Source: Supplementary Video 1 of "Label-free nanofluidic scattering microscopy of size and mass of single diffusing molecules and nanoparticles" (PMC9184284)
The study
The authors develop a dark-field light-scattering method to image unlabelled biomolecules in solution inside water-filled nanochannels in silica, and use optical contrast and motion to estimate their mass and size.

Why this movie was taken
It is an example recording of one protein type, thyroglobulin (669 kDa, purified, in PBS), in Channel I (cross-section 100 × 27 nm). There are no cells and no fluorescent label. Applied pressure is off during imaging. Top strip: processed image of a 15 µm length of channel, with the empty-channel background removed; the colour bar gives relative contrast (about 5 to -10, × 10^-4), darker meaning less scattered light than the empty channel. A thyroglobulin molecule appears as a dark spot. Below: a drawn white dot and trail from the tracking algorithm; only their horizontal position is measured, the vertical position is randomly generated. Scale bar 1 µm. The printed clock runs 0 to 4286 ms; playback is ten times slower than real time. The paper gives 200 frames per second for its movies.

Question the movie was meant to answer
Can a single unlabelled protein be detected inside the channel, and how does its position along the channel change with time?

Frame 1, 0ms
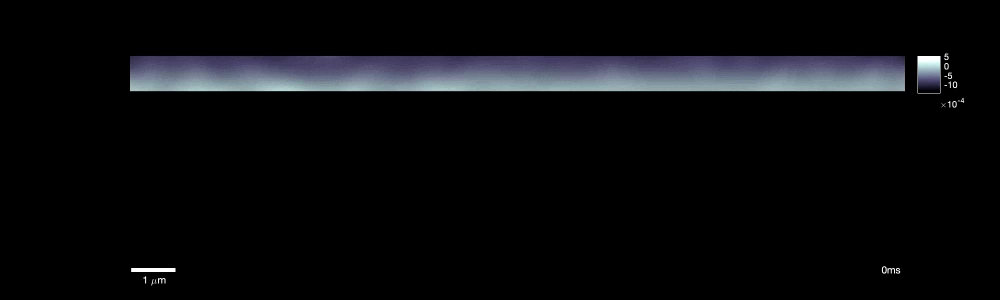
The system is purified thyroglobulin in saline, confined one molecule at a time or nearly so in a water-filled silica channel. In the thyroid, this large glycoprotein, a dimer of two roughly 330 kDa chains, is secreted into the follicle lumen, where its tyrosines are iodinated to make and store thyroid hormone. Here it has no cell, partner or motor, so with pressure off thermal collisions with water should drive its movement. From other work, its hydrodynamic diameter is roughly 17 nm, so the 27 nm channel dimension leaves little clearance; wall drag probably slows it below its free-solution diffusion, and brief sticking is possible.

Water in the channel scatters light because its refractive index is lower than silica's. A protein displaces water with denser, more polarizable material, partly offsetting that mismatch, so it should appear as a local dip in scattering whose depth reports mass and whose wandering reports hydrodynamic size.

At 0 ms no thyroglobulin is convincingly detected: the channel shows no compact dark spot, and no tracked position is drawn. The broad shading runs along the whole length, so it is probably residual background rather than protein. A molecule could still lie outside this 15 µm stretch or be hidden by noise.

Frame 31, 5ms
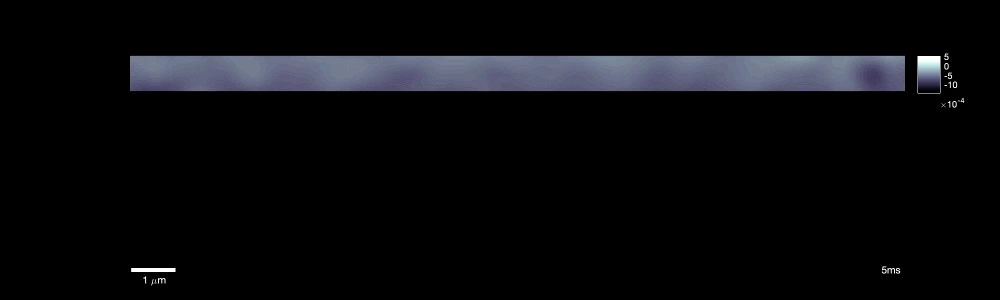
A single thyroglobulin molecule is probably now in view near one end of the imaged channel, where a compact dip in scattering stands out about 0.7 µm from the edge. The dip is roughly half a micrometre wide, dozens of times the protein's diameter, so its width reflects optical blur; only its total contrast carries information about mass.

How the molecule got there is unresolved. With a free diffusion coefficient of about 25 µm²/s (from other work), thermal motion would carry it typically 0.5 µm in 5 ms, and less with wall drag, so entry past the nearby edge is possible. It could equally have been there at 0 ms, hidden by the shading. That shading vanished along the whole channel within one frame, which supports background rather than protein and makes the earlier non-detection weak evidence of absence.

No tracked position is drawn yet, and one sighting cannot show diffusion or rule out a stuck molecule.

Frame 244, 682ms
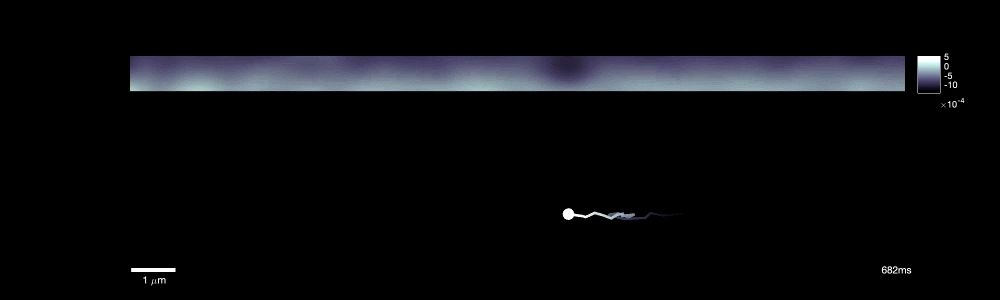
A single thyroglobulin molecule is now clearly detected and has wandered far into the channel. The dip seen at 5 ms stayed within about 1.6 µm of its end until about 62 ms, then none stood out from about 72 to 110 ms, even when the shading was absent. The molecule probably slipped out past the nearby end. By 119 ms a stronger dip was back 0.8 µm from that end, so either the same molecule returned or another entered.

From then on one dip and the tracked position stay together. The molecule hovered about 3 to 4 µm inside for roughly 200 ms, turned back toward the end near 400 ms, then drifted to near mid-channel, a net 6.9 µm. The doubling back is expected of thermal motion and shows that it is not stuck to the silica.

The whole run gives a diffusion coefficient of about 10 µm²/s, well below the free-solution value and consistent with wall drag. At that rate about 3.4 µm would be typical, so 6.9 µm is a long but plausible chance excursion; a weak drift is not excluded.

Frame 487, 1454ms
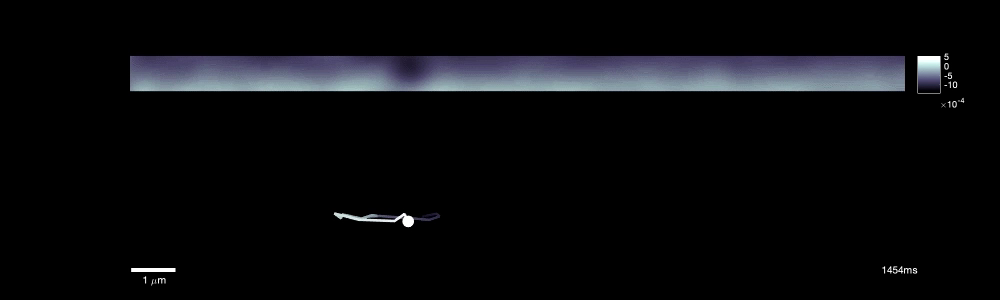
The thyroglobulin molecule is still diffusing freely, with no sign of sticking or steady flow. It is the same molecule as at 682 ms, because one dip can be followed without a break and no second one appears. It first turned back about 1.2 µm, by 758 ms, then advanced about 7 µm to 4.2 µm from the far end by 1301 ms. It rebounded 3 µm within about 40 ms and has since moved back and forth, ending about 3.7 µm from where it was at 682 ms.

In its last 60 ms it crept about 1 µm onward, then reversed and moved back about 1.7 µm within roughly 20 ms. Residual flow would carry it consistently in one direction, so these reversals favour thermal motion. Its near-halt around 1406 to 1416 ms is too short to show binding to the wall.

Steps over about 10 ms range from almost nothing to 1.4 µm. Over the whole interval they give about 13 µm²/s, roughly half the free-solution value, which again suggests that the nearby walls slow the protein.

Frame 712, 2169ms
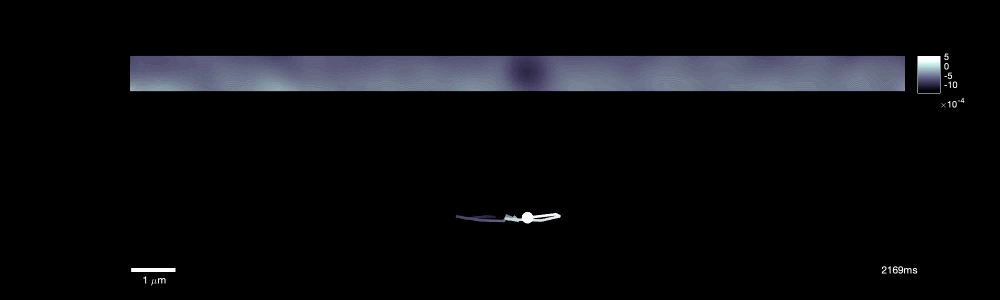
Thyroglobulin is still diffusing, and in this interval it made its longest reach from the end where it was first seen. The unbroken track shows one molecule throughout. It moved on to 1.9 µm from the far end by 1816 ms, lingered there for about 90 ms, then returned 4.6 µm in about 40 ms (1902 to 1940 ms). It now lies near mid-channel, about 2.7 µm from its 1454 ms position and on the opposite side from the previous net shift. Such reversals speak against steady flow. At 15 to 18 µm²/s the fast return is four times the typical displacement, so a brief push cannot be excluded, though a rare run of chance steps could produce it.

From 1692 to 1750 ms the molecule stayed within 0.2 µm, the longest such pause so far, then moved off. Pure diffusion will sometimes produce a pause like this, so wall contact is possible but not needed.

The interval gives about 18 µm²/s, still below the free-solution value.

The dip briefly faded and broadened near 2150 ms, then recovered, probably from noise or motion blur rather than a change in mass.

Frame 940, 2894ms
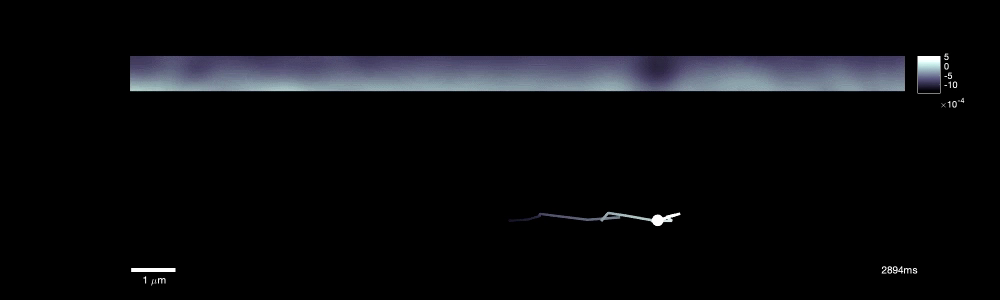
Thyroglobulin is still diffusing, with no sign of capture by the silica wall. The molecule seen at 2169 ms was followed without a break: it hovered around mid-channel until about 2410 ms, travelled out to 11.9 µm from the far end by about 2540 ms, came back to within a micrometre of mid-channel, and lingered there until about 2820 ms. It then set off again, and its dip now sits about 2.9 µm from its 2169 ms position.

Roughly 2.4 µm of that came in the last 57 ms. The molecule jumped about 1.5 µm within 10 ms, fell back 0.4 µm, advanced in smaller steps, then overshot and reversed again. An earlier outward trip that was fully undone, and two reversals within this run, argue against steady flow.

The last six steps alone give almost 30 µm²/s, but the whole interval gives about 13, roughly half the free-solution value. This is what drag from walls so close to the protein would do.

A single compact dip stays aligned with the tracker as the background shading fades and returns, so the tracker is following protein.

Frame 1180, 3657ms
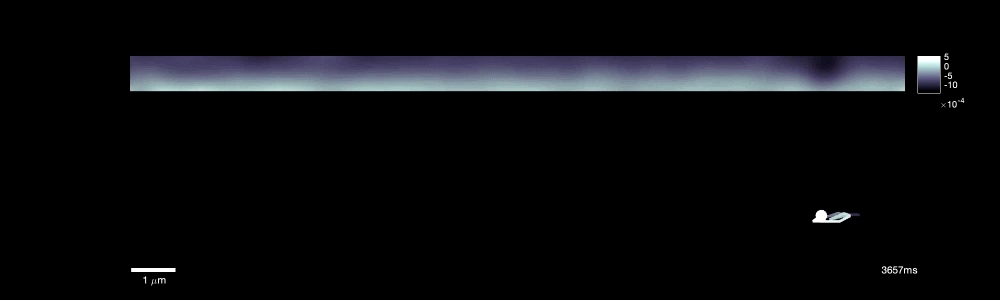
Thyroglobulin has paused its long excursions and is wandering locally near the end where it first appeared, but it is not immobilized on the silica. The track is unbroken, so this is the same molecule. After 2894 ms it fell back about 2.5 µm within 40 ms, swung out past 14 µm from the far end by about 3040 ms, retreated to 10.7 µm near 3295 ms, and advanced again to 16.4 µm by 3580 ms. It now lies about 3.7 µm from its 2894 ms position and 1.9 µm from the near end. The swings in both directions argue against steady flow.

Over the last 58 ms it advanced about 0.7 µm, slowed near the turning point, then returned, ending only 0.1 µm from where it began. These steps give about 3 µm²/s, against about 12 to 13 for the whole interval. About one in nine comparable stretches of the track so far is as quiet, so a chance quiet spell is the simplest explanation, and brief slowing near a wall is possible but not shown.

A single compact dip persists, with no visible sign of a second molecule.

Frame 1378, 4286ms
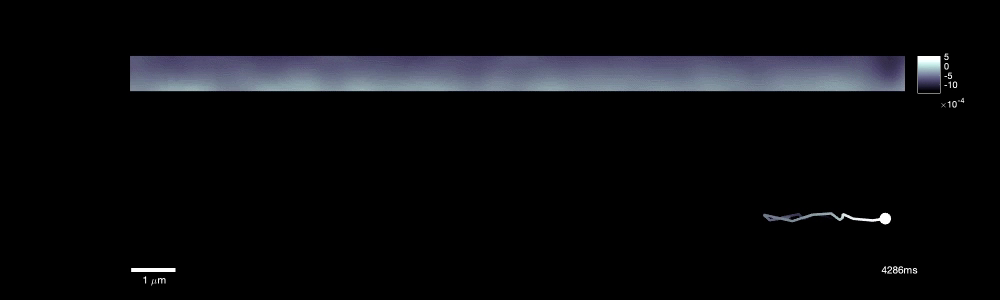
Thyroglobulin has twice disappeared at the near end of view and come back, and it is now at that end again. The quiet spell ended with a 1.5 µm step at about 3713 ms, so there was no lasting capture by the silica. The dip hovered within about 1 µm of the end, then was lost from about 3790 ms. A weak dip returned near 3847 ms and was tracked from 3876 to 3943 ms, after which none was visible or tracked until 4105 ms. The molecule probably diffused out past the end each time. The one that came back has a similar dip depth, so it may be the same molecule or an identical one. Tracked leaps at 3752 and 3933 ms have no dip beneath them and are probably errors.

Since returning, the molecule came back to half a micrometre from the end, reversed, turned again near 4238 ms and travelled about 2.7 µm to the end by 4286 ms. This near-complete round trip is hard to reconcile with steady flow. The last six steps give roughly 20 µm²/s, or 14 without the largest, too few to compare with earlier mobility.

The dip is now cut off by the edge of view, so its mass readout is unreliable here. One unlabelled protein was detectable and mobile. Its identity is continuous up to about 3781 ms but not across the two absences.

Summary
Thyroglobulin displaces water in the channel with denser, more polarizable material, and its scattered light interferes with the channel's own to give a moving dip (as described for this method in PMC12996530). With pressure off and no motor or partner, thermal collisions should move it. No molecule was convincingly visible at 0 ms. A weak dip stayed near one end from 5 to about 62 ms, vanished, and a stronger one was back by 119 ms.

From 119 to about 3781 ms one molecule was followed without a break. It wandered from that end past mid-channel, reached 1.9 µm from the far end at 1816 ms, and returned, ending almost exactly where it began. It then disappeared at the near end from about 3790 to 3840 ms and from about 3950 to 4100 ms, and was at that end again at 4286 ms. Exit past the edge and return, or replacement by another molecule, would look the same.

Over the unbroken track the diffusion coefficient is about 13 to 16 µm²/s, a little over half the free-solution value. I saw no lasting capture by silica.

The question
Detection is answered clearly: one compact dip lies under the tracked position in nearly every frame examined while tracking runs, and no dip stands out during most of the absences. Its identity as thyroglobulin rests on the purified sample, not on the images alone.

How position changes is answered well. Mean squared displacement grows in proportion to time from 10 to 200 ms, and the average step is close to zero, as expected of thermal motion without flow. One track cannot exclude a weak drift. The scale bar makes the strip about 17.6 µm long rather than 15; with the shorter length the diffusion coefficient would be 10 to 12 µm²/s. The frames provide no calibrated mass.

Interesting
First, thyroglobulin moved at roughly half its expected free-solution rate. Textbook wall-drag theory for a 17 nm sphere midway between plates 27 nm apart also predicts about half, and confinement is known to slow molecules in such channels (PMC12996530). I am fairly confident of the slowing, less of the cause, because the free value and the length scale are uncertain. Channels of several heights would test it.

Second, no lasting adsorption was visible over about four seconds. Like-charge repulsion between this acidic protein and silica may help, although saline screens it strongly; a surface coating is another possibility. I am fairly sure for this track, but not about the cause. The longest pause, about 57 ms within 0.2 µm from 1692 ms, and the quieter movement near 3657 ms both fit chance. Varying pH, salt and coating across many molecules would test it.

Third, the molecule returned 4.6 µm in about 40 ms at 1902 to 1940 ms, which simulated diffusion at this track's rate rarely matches, roughly one track in a hundred or fewer. A rare chance run, a brief flow pulse or a locally freer stretch of channel could each explain it; confidence is low, since I noticed it after the fact. Seeing whether two molecules in one channel jump together would separate flow from chance.

